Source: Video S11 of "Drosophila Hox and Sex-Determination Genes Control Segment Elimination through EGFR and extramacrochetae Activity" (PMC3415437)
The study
The authors film the abdomen of living Drosophila pupae to study how the seventh abdominal segment (A7), present in adult females but absent in adult males, comes to differ between the sexes. Adult abdominal epidermis derives from histoblasts, small diploid cells that replace the large polytenic larval epidermal cells.

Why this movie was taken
To follow A7 histoblasts in a male pupa expressing Diap1, a protein that prevents cell death. Genotype: esg-Gal4 act>y+>Gal4/UAS-Diap1; UAS-flp/UAS-Diap1, with UAS-GFP according to the figure legend. Green is GFP permanently marking histoblasts. Single panel, confocal maximum projections; posterior is at the top by the paper's convention, and other movie captions place the genitalia there. The caption gives about 36–42 h after puparium formation, and the methods give 10 min per frame; 65 frames would then span about 10.7 h, so the timing is unsure. No printed clock or scale.

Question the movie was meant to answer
What do the A7 histoblasts do over this period when cell death is inhibited?

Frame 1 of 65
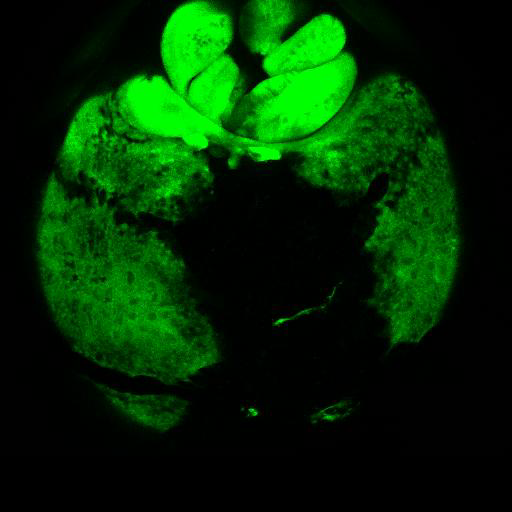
The dorsal abdominal epidermis of this male pupa is partway through replacing its larval cells. GFP marks histoblasts and their descendants. Bright genital lobes give the posterior end, so the paired, dimmer sheets next to them are probably A7, and the larger sheets anterior to these A6, with part of A5 beyond. The sheets remain lateral, and the broad unlabelled territory across the midline is presumably still covered by large polytenic larval cells.

Normally, histoblasts divide and spread toward the midline while larval cells are extruded inward, die and are engulfed by hemocytes. A female keeps A7 as a segment, whereas a male loses it under the Hox gene *Abd-B* and the sex-determination pathway. Here Diap1, which blocks caspases, is supplied to the histoblasts but not to the larval cells, so larval replacement should continue. If caspase-dependent death alone removes male A7, the segment should persist; if its cells are also extruded or displaced, it could still shrink.

At the start, A7 is substantial on both sides. A much brighter wedge lies between left A7 and the genitalia and runs into a thin rim along the genital margin. It is as bright as the genital lobes, so it is probably A8 or other genital-disc tissue and not A7. Ragged dark gaps, probably remaining larval cells, still partly separate A7 from A6. The patchy A7 signal cannot by itself show that cells are dying.

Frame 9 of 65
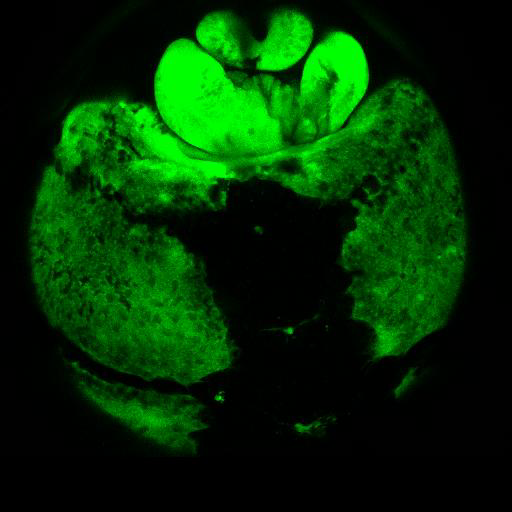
The histoblast sheets keep advancing over larval territory. A6 edges move toward the midline, most clearly on the right, where the slit-like gap between A6 and A7 also breaks up into small dark holes, as expected if the last larval cells there are being removed. A5 also enlarges. Larval replacement therefore continues with Diap1 in the histoblasts.

The bright wedge between left A7 and the genitalia narrows to roughly half its width, partly because a genital lobe swings across it, and stretches into a strip along the margin. A8 being removed or tucked under as the genitalia turn would look like this. Left A7 and the wedge together lose about a quarter of their front-to-back depth. At the midline the bright islands flatten into the thin rim that already ran along the genitalia, and this thickens into a bridge joining left and right A7. The islands may be cells incorporated into the bridge or cells being shed; small bright bodies nearby could be debris or hemocytes that engulfed it.

The genitalia rotate until their lobes lie nearly symmetrically about the midline, with a small pair, perhaps the anal plates, pointing away from A7. Normal male genitalia turn 360° (PMC6338758), so such a pose fits a half turn as well as a finished one.

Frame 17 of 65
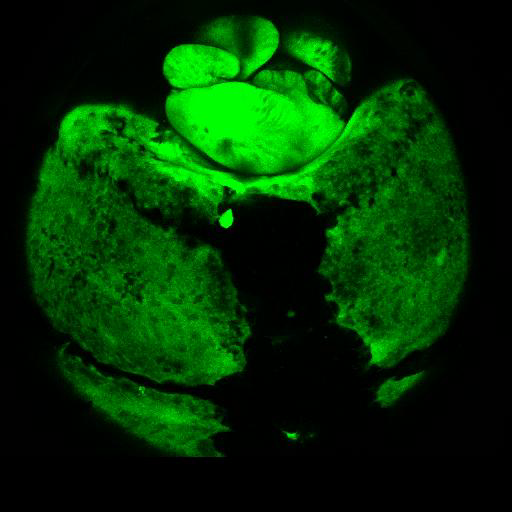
The genitalia rotate well past the symmetrical pose: the large lobe swings from beside the midline to face A7, and the small posterior pair turns to the left. The symmetrical pose was therefore probably the half-way point of the normal 360° turn. Rotation is often described as ending near 36 h, but in this study's own normal male, filmed from a nominal 36 h, the genitalia also keep turning, so rotation alone does not make this pupa younger than its caption.

Larval replacement continues: both A6 fronts advance, A5 enlarges, and the left A6–A7 gap narrows, as expected if larval cells between the sheets are being extruded.

Left A7 becomes shorter from front to back. The seam with A6 moves toward the genitalia while the genital margin moves toward A6, taking away about another quarter of the depth between them. The remains of the bright wedge break into streaks along the margin.

The A7 bridge consolidates as the small dark hole on its right side closes, probably by loss of a remaining larval cell; a second pocket stays open on its left. A very bright body gathers at the bridge's anterior edge and then moves out over larval territory. It may be a hemocyte carrying engulfed GFP or a shed labelled cell; alone it does not show histoblast death.

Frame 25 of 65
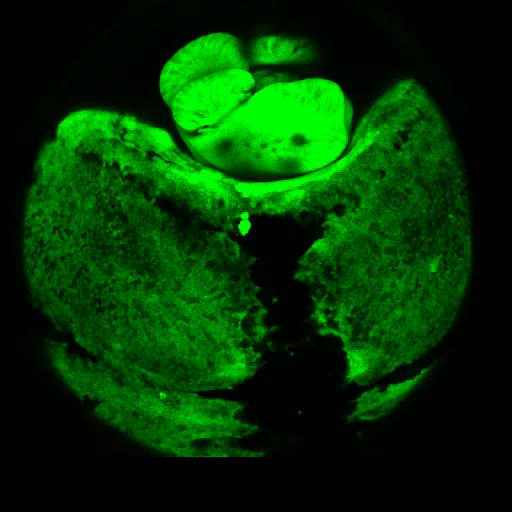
The A6 histoblasts approach the dorsal midline from both sides, at least halving the width of the larval territory between their fronts, while A5 also spreads inward. The remaining larval cells are presumably being extruded as these fronts close. Thin labelled strands briefly span the gap; they may be protrusions from the fronts or hemocyte processes.

A7 changes in two ways at once. At the midline its bridge thickens anteriorly, and the dark pocket on the bridge's left closes late in the interval. On both flanks A7 gets shorter from front to back, by about a quarter on the left and a fifth on the right, as A6 spreads toward the genitalia. Normal males in this study also bring A6 toward the genitalia as A7 disappears, so blocking caspases has not stopped this step. Extrusion, crowding or tucking under the genitalia could each shorten A7, and this surface view does not separate them.

The genitalia keep turning, and the tissue beside them forms streaks parallel to their margin, perhaps because rotation stretches the cells. The very bright body stays near the bridge and becomes two-lobed, consistent with a hemocyte carrying debris or a fragmenting cell.

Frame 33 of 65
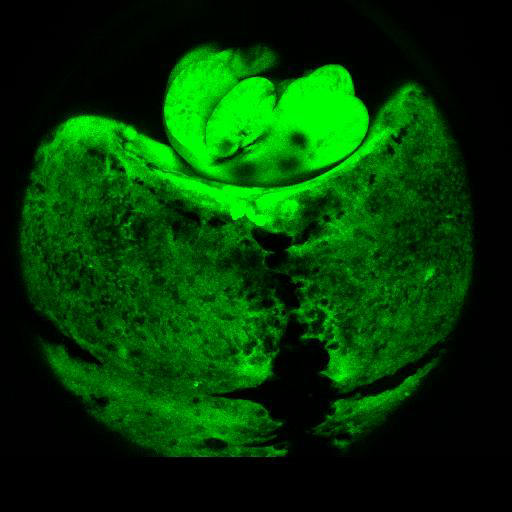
The A6 histoblast sheets are closing the dorsal midline. Their fronts come closest around the middle of A6 and along thin labelled strands beside A7, which cut the larval territory there into small pockets, while a wider opening persists toward A5. The rounded, scalloped holes along both fronts probably mark single larval cells being surrounded by histoblasts before extrusion, so replacement now proceeds almost cell by cell.

A7 and its bright border keep shortening on the flanks, by about a fifth on the left and more on the right, as the seam with A6 and the genital margin draw together. On the left the seam breaks into a line of small dark dots, joining the two segments into one sheet while still marking their boundary. The midline bridge, by contrast, deepens as the larval gap in front of it fills, so A7 tissue is accumulating there while it narrows laterally.

The very bright body returns to the bridge by about frame 30, then merges or overlaps with bright clumps at its anterior edge. A debris-laden hemocyte remains plausible, but clustered labelled cells could look similar. The genitalia turn further, and more slowly than before.

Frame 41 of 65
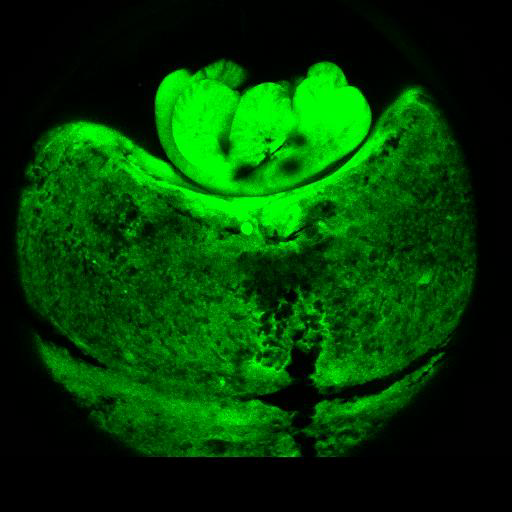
The left and right A6 histoblast sheets fuse across the dorsal midline. In posterior A6 their fronts meet by about frame 37 and leave a continuous, dim band, perhaps because the newly joined epithelium is thin or lies deeper. Further anterior, labelled cells form a lattice around many small holes, probably single larval cells awaiting extrusion. The opening toward A5 narrows to a slit, and the A5 fronts also approach.

The dark pocket between A6 and the A7 bridge collapses to a thin cleft, early in the interval for the most part, bringing A7 and A6 together at the midline. A7 is still present as a strongly labelled band along the genital margin, but it is shrinking: the flanks lose another fifth or so of their depth, more on the left, and the midline bridge has begun to shorten too, as the genital margin moves toward the cleft. It has outlasted the midline larval cells beside it, yet it is not being held at its earlier size.

One bright body rounds up and separates from the bridge's anterior edge by frames 40–41. It could be a debris-filled hemocyte or a shed labelled cell. The genitalia keep turning, more slowly, and the small lobe pair comes round toward A7.

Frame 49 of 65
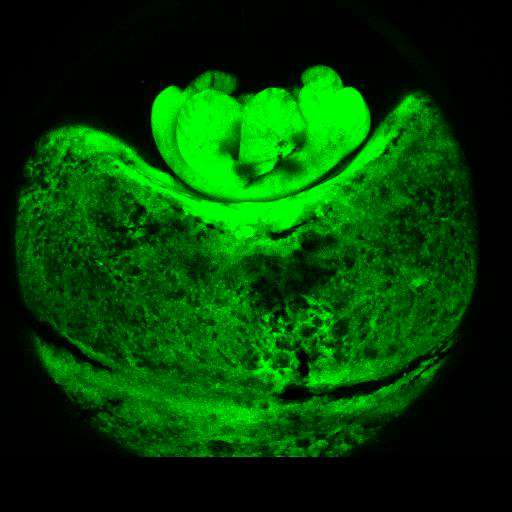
The histoblasts are closing the last dorsal openings. The A5 fronts fuse across the midline by about frame 45, before the remnant at the A5–A6 border closes, so closure does not run as a simple wave from posterior to anterior. That remnant retreats from the left, and the A6 midline slit narrows to a small hole, presumably as the last larval cells are extruded. Rounded holes remain in the lattice just posterior to it, so replacement is incomplete there.

A7 persists as a continuous, strongly labelled band, but its midline bridge now shortens from front to back by about a quarter, measured from the genital margin to the cleft that still marks its border with A6 on the right. The left-hand cleft fills. The flanks, already narrow, change less. The shortening that began laterally has therefore reached the midline; compaction, tucking under or extrusion could produce it.

The bright body stays against the bridge and becomes a doublet by frame 48, so it could be a fragmenting cell or two debris-filled hemocytes. The genitalia turn only slightly and reach a second symmetrical pose, about half a turn from the first, with the small pair of lobes now facing A7. Anal plates end up dorsal in normal males, so rotation is probably almost complete.

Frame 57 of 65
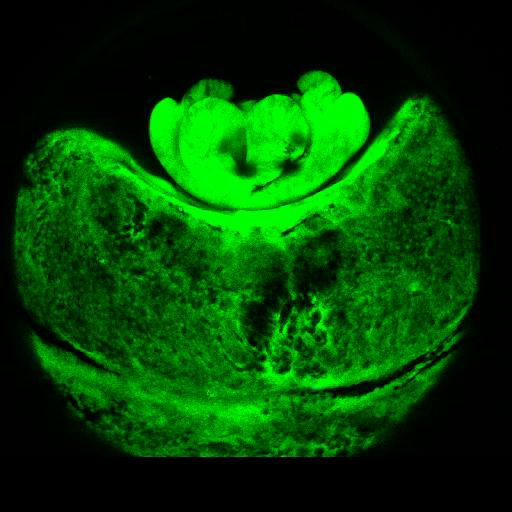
The A7 band keeps shortening from front to back at the midline. Its bridge loses about another quarter of its depth, continuing the earlier shortening at much the same pace, although it stays strongly labelled and continuous. The genital margin advances toward it, and small dark gaps scallop its anterior edge where the seam with A6 ran. With Diap1 in these cells, compaction, tucking beneath the genitalia or cell extrusion could each explain this; I see no individual A7 cell leaving, so these frames do not decide between them. The bright doublet disappears against the bridge by about frame 56, by merging, dispersing or moving deeper.

The A6 midline hole and the midline remnant at the A5–A6 border close by about frame 54, presumably as the last larval cells there leave; a slit along that border stays open on the right. The adjoining lattice narrows and its pores elongate, as if squeezed from both sides. A thin labelled seam appears along the midline anterior to A7, probably where the A6 halves met. Dim patches flank it, and a new one opens beside the lattice from about frame 55; these may be deeper or thinner epithelium. Genital rotation has nearly stopped.

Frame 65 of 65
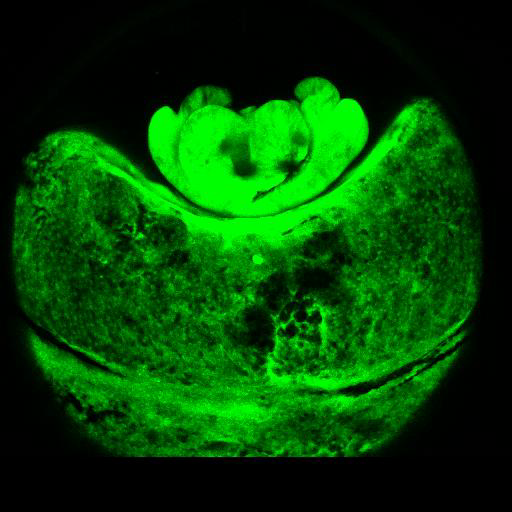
The A7 band shortens more slowly at the midline, losing a further fifth or less of its depth, mainly because the genital margin still creeps anteriorly while the border with A6 stays nearly in place. It ends the movie thin but continuous and strongly labelled, at well under half its greatest midline depth. Diap1 has therefore not kept A7 at its former size. Whether the strip that remains is A7 is uncertain: normal males in this study keep a labelled rim at the genital margin even after A6 has reached it, so some or all of the strip could be that rim. The movie also cannot say whether the narrowing came from compaction, tucking under or extrusion.

One bright round body emerges at the bridge's anterior edge around frame 60 and travels steadily across A6 until it stands clear. This may be part of the earlier doublet, and suggests a debris-laden hemocyte or a shed cell; it does not prove A7 death.

Lattice pores in A6 fill in on the anterior side while rounder ones remain posteriorly, and the dim patch beside them widens, so epithelial repair there is still unfinished. The genitalia barely turn further.

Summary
Times assume 10 min per frame. Histoblasts, with Diap1 blocking their caspases, spread over the abdomen as the larval cells, which lack the transgene, disappear, presumably by extrusion. At the start, broad lateral A7 and A6 sheets flank wide larval territory, and a brighter wedge, probably A8, lies between left A7 and the genitalia. By about 1.3 h (frame 9) that wedge has narrowed and a labelled bridge joins left and right A7. The A6 fronts meet in posterior A6 at about 6 h (frame 37). A5 closes at about 7.3 h, and the last large midline opening at about 8.8 h, though a small porous patch and a right-hand A5–A6 slit remain. The genitalia make about half a turn between frames 9 and 49, slow, and barely move afterwards. A7 shortens from front to back throughout: on the flanks, tissue between the A6 seam and the genital margin loses roughly two-thirds of its depth between frames 9 and 49. The midline bridge first grows, then shortens steadily from about frame 33, by roughly 60% at the end. A thin, continuous strip remains at 10.7 h.

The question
With death inhibited, the A7 histoblasts still spread, join across the midline and contact A6, but the segment then shrinks to a narrow strip along the genitalia while A6 closes in. Frames 1–33 show the spreading and joining, frames 9–49 the shortening on the flanks, frames 33–65 that at the midline. In this study's normal male, A6 also closes on the genitalia as rotation ends, so Diap1 did not visibly prevent A7 reduction. That makes a cause besides caspase-dependent death in these cells likely, provided Diap1 was effective. The leftover strip is weak evidence for survival: the normal male retains a rim there, and this movie stops before the stage at which that male's A6 had fully reached it. Extrusion is the likeliest route, since the study's captions report delaminating A7 histoblasts in males without Diap1, but no individual cell is seen leaving here, and compaction or tucking under remain possible. The pupae are not matched in age, marker or scale, so a delay or partial rescue cannot be excluded.

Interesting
1. The persistent strip may be largely not A7. It matches the bright wedge and genital lobes more than the dim early A7 sheets, and a similar rim persists in normal males. I am moderately confident. An A7-specific lineage marker with a membrane label and optical cross-sections would separate A7 from A8 or genital-disc tissue.

2. Genital rotation may help shorten A7. Flank shortening runs alongside the turning and streaks form along the margin, but the midline continues to shorten after turning nearly stops, and A6 advances over the same period. Confidence is low. Blocking rotation, for example by reducing Myosin 1D or severing the margin by laser, while tracking A7 cells would test it.

3. The porous A6 patch outlasts midline fusion. Its rounded holes probably mark slow larval extrusion or deeper tissue, perhaps because Diap1 makes the histoblasts crowd differently; small dark holes also appear after fusion in the matching-driver male without Diap1, so Diap1 need not be the cause. Labelling larval nuclei and junctions would distinguish these.

